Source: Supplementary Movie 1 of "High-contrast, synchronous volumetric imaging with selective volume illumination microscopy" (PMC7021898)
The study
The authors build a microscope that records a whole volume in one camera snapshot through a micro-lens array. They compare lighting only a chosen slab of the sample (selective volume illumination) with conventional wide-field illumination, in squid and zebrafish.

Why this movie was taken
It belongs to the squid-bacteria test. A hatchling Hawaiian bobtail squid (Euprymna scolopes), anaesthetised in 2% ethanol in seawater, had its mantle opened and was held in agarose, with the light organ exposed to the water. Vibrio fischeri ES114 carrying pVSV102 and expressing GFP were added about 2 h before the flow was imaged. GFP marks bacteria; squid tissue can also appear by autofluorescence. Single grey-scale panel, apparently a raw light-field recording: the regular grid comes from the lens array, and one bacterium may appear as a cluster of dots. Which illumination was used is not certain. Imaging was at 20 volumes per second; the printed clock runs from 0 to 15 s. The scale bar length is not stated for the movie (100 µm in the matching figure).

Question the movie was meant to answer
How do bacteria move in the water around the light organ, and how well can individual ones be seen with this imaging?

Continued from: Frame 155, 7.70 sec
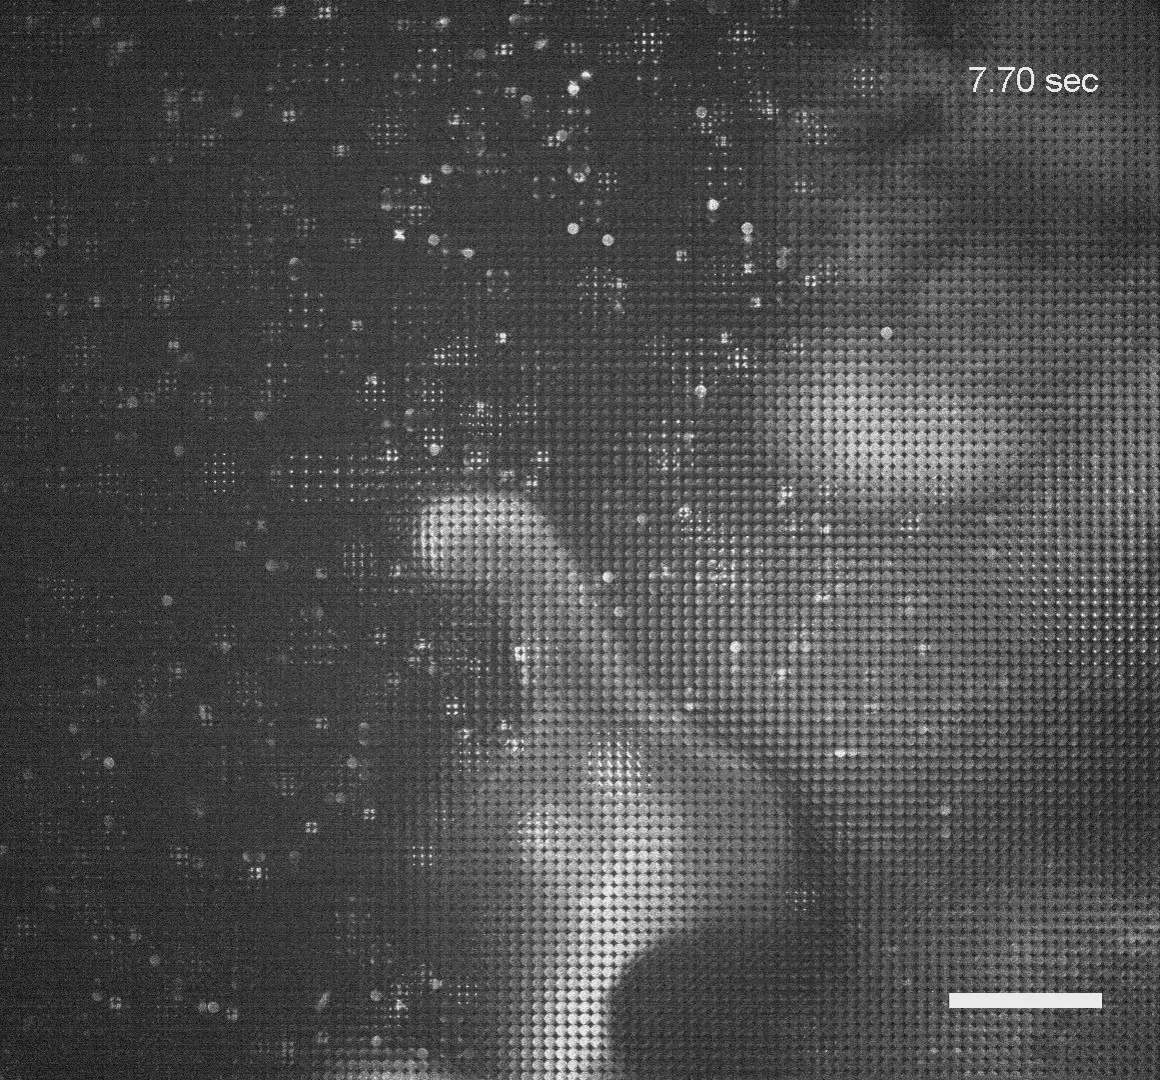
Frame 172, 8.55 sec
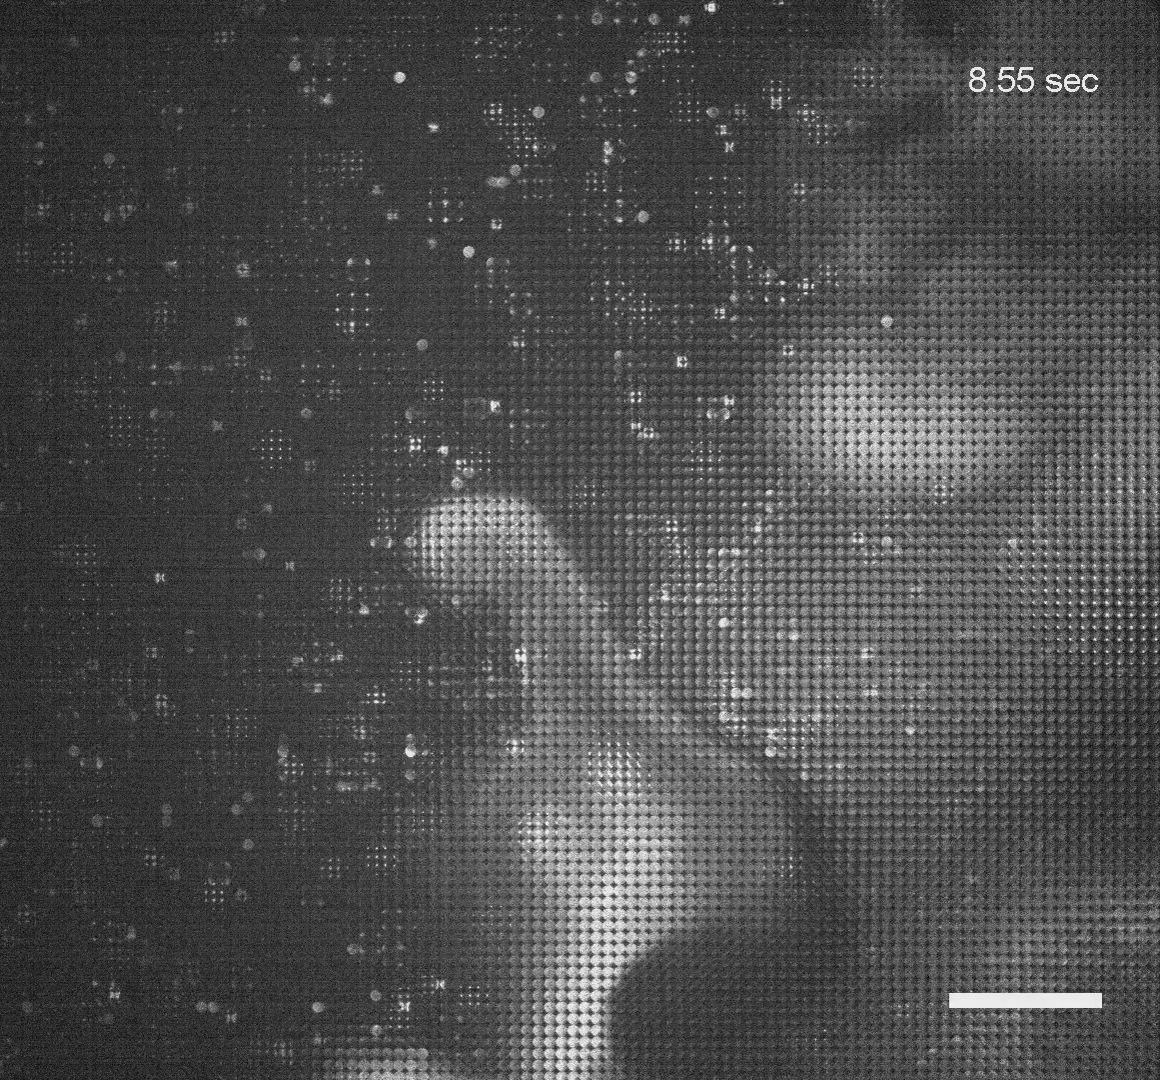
Cilia-driven flow probably carries some bacteria across the appendage as well as around it, which would give the circulation a path in depth near the organ. Twice, compact signals reach the convex flank (about 7.7 and 8.0 to 8.1 s), then spread into dot grids overlying the shaft and vanish within a few tenths of a second. This favours passage above or below the shaft over capture. Shortly after the second, a bright spot appears in the concave bay at 8.35 s and holds its place for about 0.1 s as its shape changes. It is probably a cell rising or sinking into focus there, and it could be one that crossed, but no track links it to the flank.

The bay's earlier group is swept outward by about 8.1 s, and fresh signals follow. Between tissue and appendage, new arrivals again draw out into an oblique band resembling that at 1.50 s, so this is probably a recurring flow path through which cells pass, not an aggregate. Several bacteria gather close to the tip by the end, but retention is not yet shown.

No jerk falls in this interval, yet the flow runs on. The larger tissue shifts gradually by about 4 to 5 µm, and the compact spot over it shifts the same way, which favours something fixed to the tissue.

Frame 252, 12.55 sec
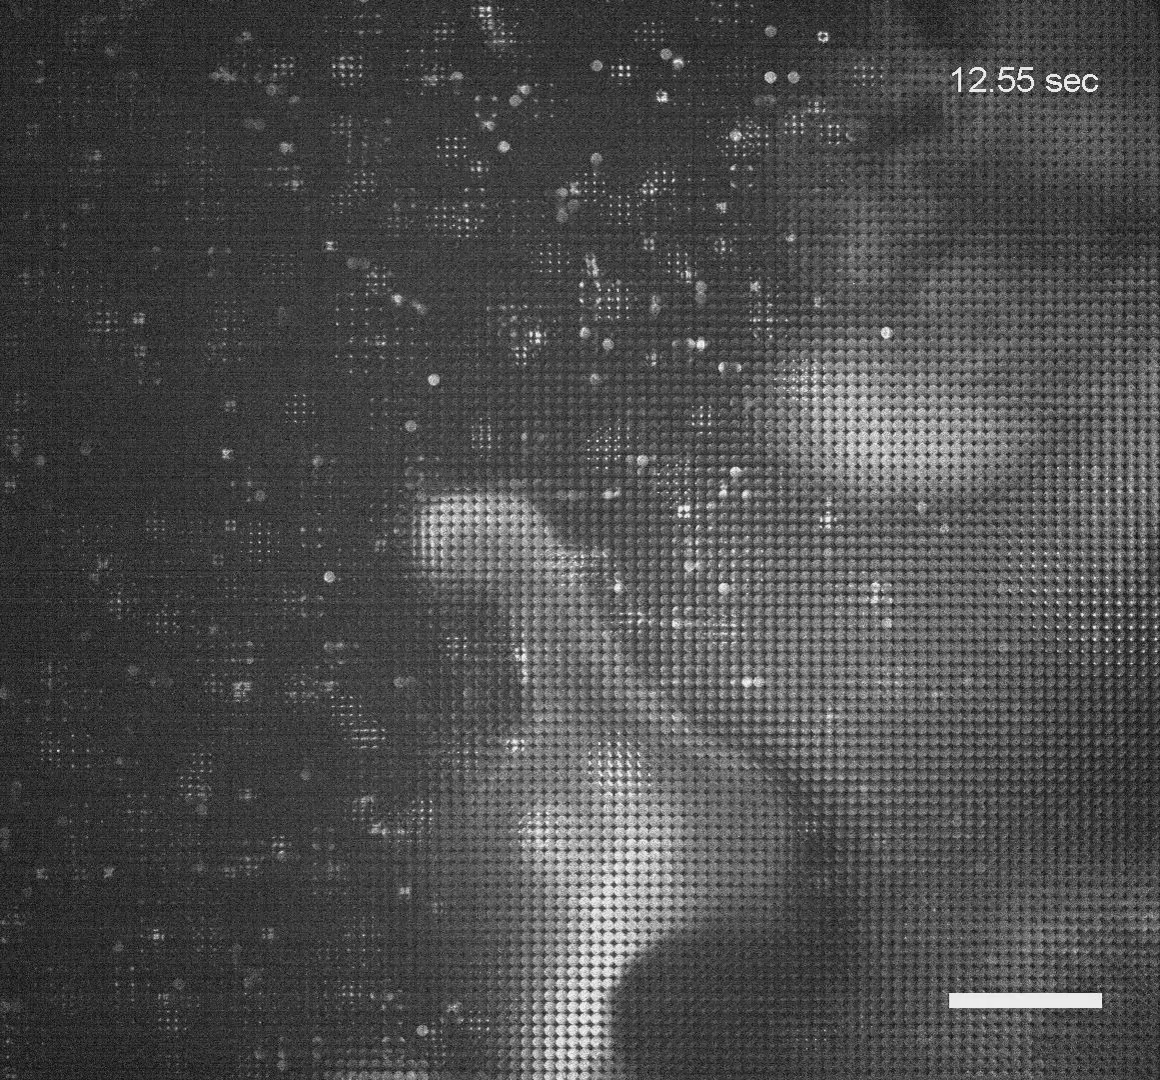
Flow, probably driven by cilia, keeps bringing bacteria past the organ, and the proposed route across the appendage now has better support. A blurred dot grid enters the shaft from its convex edge at about 11.6 s and drifts over it toward the concave edge by about 12.0 s before fading. Compact spots in the concave bay at 12.05 s sharpen in place from about 11.95 s, while that grid is still over the shaft, so they are other cells arriving through depth. At 12.05 to 12.30 s more cells reach the convex flank, and by 12.55 s their signal has spread over the shaft. This recurrence fits transport above or below the appendage, although no single cell is tracked all the way across.

The bacteria that had gathered near the tip are gone by about 9.8 s, so they were passing rather than held. The concave bay then fills more densely than before, peaking near 10.0 s, and its group is carried outward by about 10.4 s. The gap fills and thins as successive groups go through, still without a lasting aggregate. Just beyond the tip, one dot grid barely moves sideways from 12.05 s while tightening, as expected for a cell changing depth in slow water between the streams.

The appendage jerks inward by about 9 to 10 µm near 8.9 and 10.9 s. Each jerk slows the water leaving the bay for about a quarter of a second and the stream then recovers, so tissue movement interrupts the flow rather than powering it. The compact spot over the larger tissue stays.

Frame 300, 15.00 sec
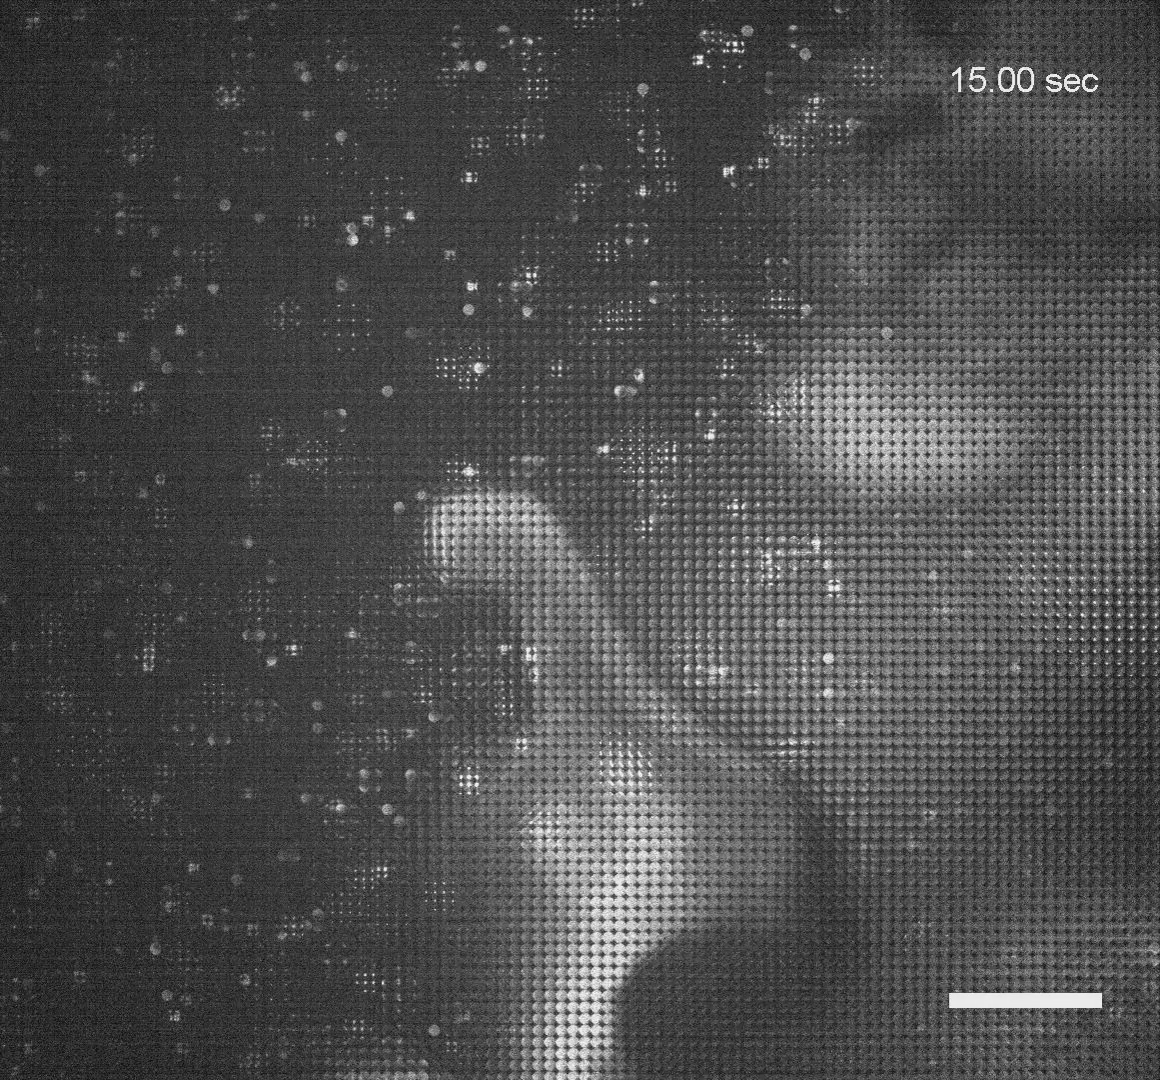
The loop, probably cilia-driven, is still delivering *V. fischeri* when the recording ends, so its paths have persisted for 15 s while the bacteria on them were replaced. A short row of cells beside the larger tissue advances into the gap between about 13.75 and 14.55 s, apparently at tens of µm/s if the bar is 100 µm. Neighbours travel together, again favouring fluid transport over swimming.

The signal on the convex flank slides across the shaft toward the concave side between 12.55 and about 12.85 s. A denser group then reaches the flank at about 13.45 s, spreads over the shaft at 13.5 to 13.7 s, and a cluster emerges in the nearly empty bay at 13.85 to 13.95 s. If these are the same cells, they crossed at roughly 250 µm/s, as did the group that seemed to cross before 1.00 s. The repeat makes crossing above or below the shaft probable, although the signal fades partway over the tissue.

Just beyond the tip, one signal lingers from about 14.15 s and tightens, probably a cell changing depth in slow water. The appendage jerks inward by about 9 µm near 12.7 and 14.6 s. Outflow from the bay slows briefly each time and recovers, so the jerks do not explain the steady circulation.

The fixed spot over the tissue brightens and dims but stays, leaving its identity open. No lasting aggregate or crypt entry is seen: this is supply, not yet colonisation.

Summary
The light organ keeps bacteria-laden seawater circulating past its surface, probably with cilia that are not resolved here. GFP-labelled *V. fischeri* are already dispersed around the curved appendage at 0.00 s, and they trace the same paths until 15.00 s while individual cells are replaced. If the bar is 100 µm, cells arrive beyond the tip at about 55–75 µm/s, cross the gap toward the convex flank at about 105–125 µm/s, and leave the concave bay at about 90 µm/s. Off the tip, inflow and outflow close into a spiral whose centre hardly moves. Groups repeatedly draw out through the gap (1.50–2.00, 8.55, 13.35–14.55 s), and the bay empties and refills, most densely near 10.0 s. Dot grids tighten or spread, so cells also shift in depth.

The whole organ jerks abruptly near 1.0, 3.2, 5.3, 7.0, 8.9, 10.9, 12.7 and 14.6 s. The appendage tip moves 9–11 µm toward the larger tissue within about 0.15 s, its base about half as far and the larger tissue 2–3 µm, then the appendage relaxes. Each jerk slows the outflow from the bay, typically to about half, for about a quarter of a second. Flow runs at full speed between jerks, so they interrupt it rather than drive it. No lasting aggregate or crypt entry is visible.

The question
Mostly answered for movement. Bacteria near the organ move mainly as passengers in a shared, recirculating flow: neighbours travel together and the pattern is stable for 15 s. At this scale viscosity dominates (PMC9632347), so flow left over from opening the mantle should have died away, and a continuing driver is needed. Cilia are the likely one. Swimming may be superimposed but cannot be separated from drift.

Individual cells can be followed when sparse and near focus (the vortex-centre cell, 0.00–7.70 s). They become ambiguous over bright tissue or in dense groups (8.55, 12.55 s), where dot grids overlap. This raw recording gives no measured depth and no illumination comparison. It matches the selective-illumination panel of a companion movie, down to the appendage jerks; there, bacteria stand out as separate spots, while the conventional wide-field panel is dominated by haze with hardly any recognisable cells. Another companion movie tracks these cells over a colour-coded depth range and shows the same inward and outward streams.

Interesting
1. The organ jerks about every 1.7–2.2 s. Similar jerks in the companion wide-field recording are about 4.2 s apart and move the dark body of the organ and a folded tissue, probably gill, together. The pull is therefore shared across the body and its rhythm varies. Heartbeat, gut or ink-sac contraction, or residual ventilation could cause it; I am sure of the jerks and unsure of the source. Imaging heart and mantle simultaneously, then deepening anaesthesia, would test this.

2. Bacteria may spiral in depth and cross the shaft into the bay. The best cases are groups that reach the convex flank, spread over the shaft and are followed by a cluster in the bay 0.3–0.5 s later (0.50–0.90, 13.45–13.95 s). That implies about 250 µm/s, plausible beside cilia given the roughly 500 µm/s used for this organ in other work (PMC9632347). Confidence is good for depth movement and moderate for crossing, since no cell is tracked throughout. Reconstructed 3D tracks, with inert beads or non-motile mutants as controls, would test this and separate transport from swimming.

3. One compact spot over the larger tissue persists throughout and shifts with that tissue, so it is probably fixed to it. Its brightness fluctuates, partly because the lens array samples it unevenly. It could be an attached symbiont or autofluorescence; I cannot tell. Imaging before adding bacteria, a second label, and washing would distinguish them.

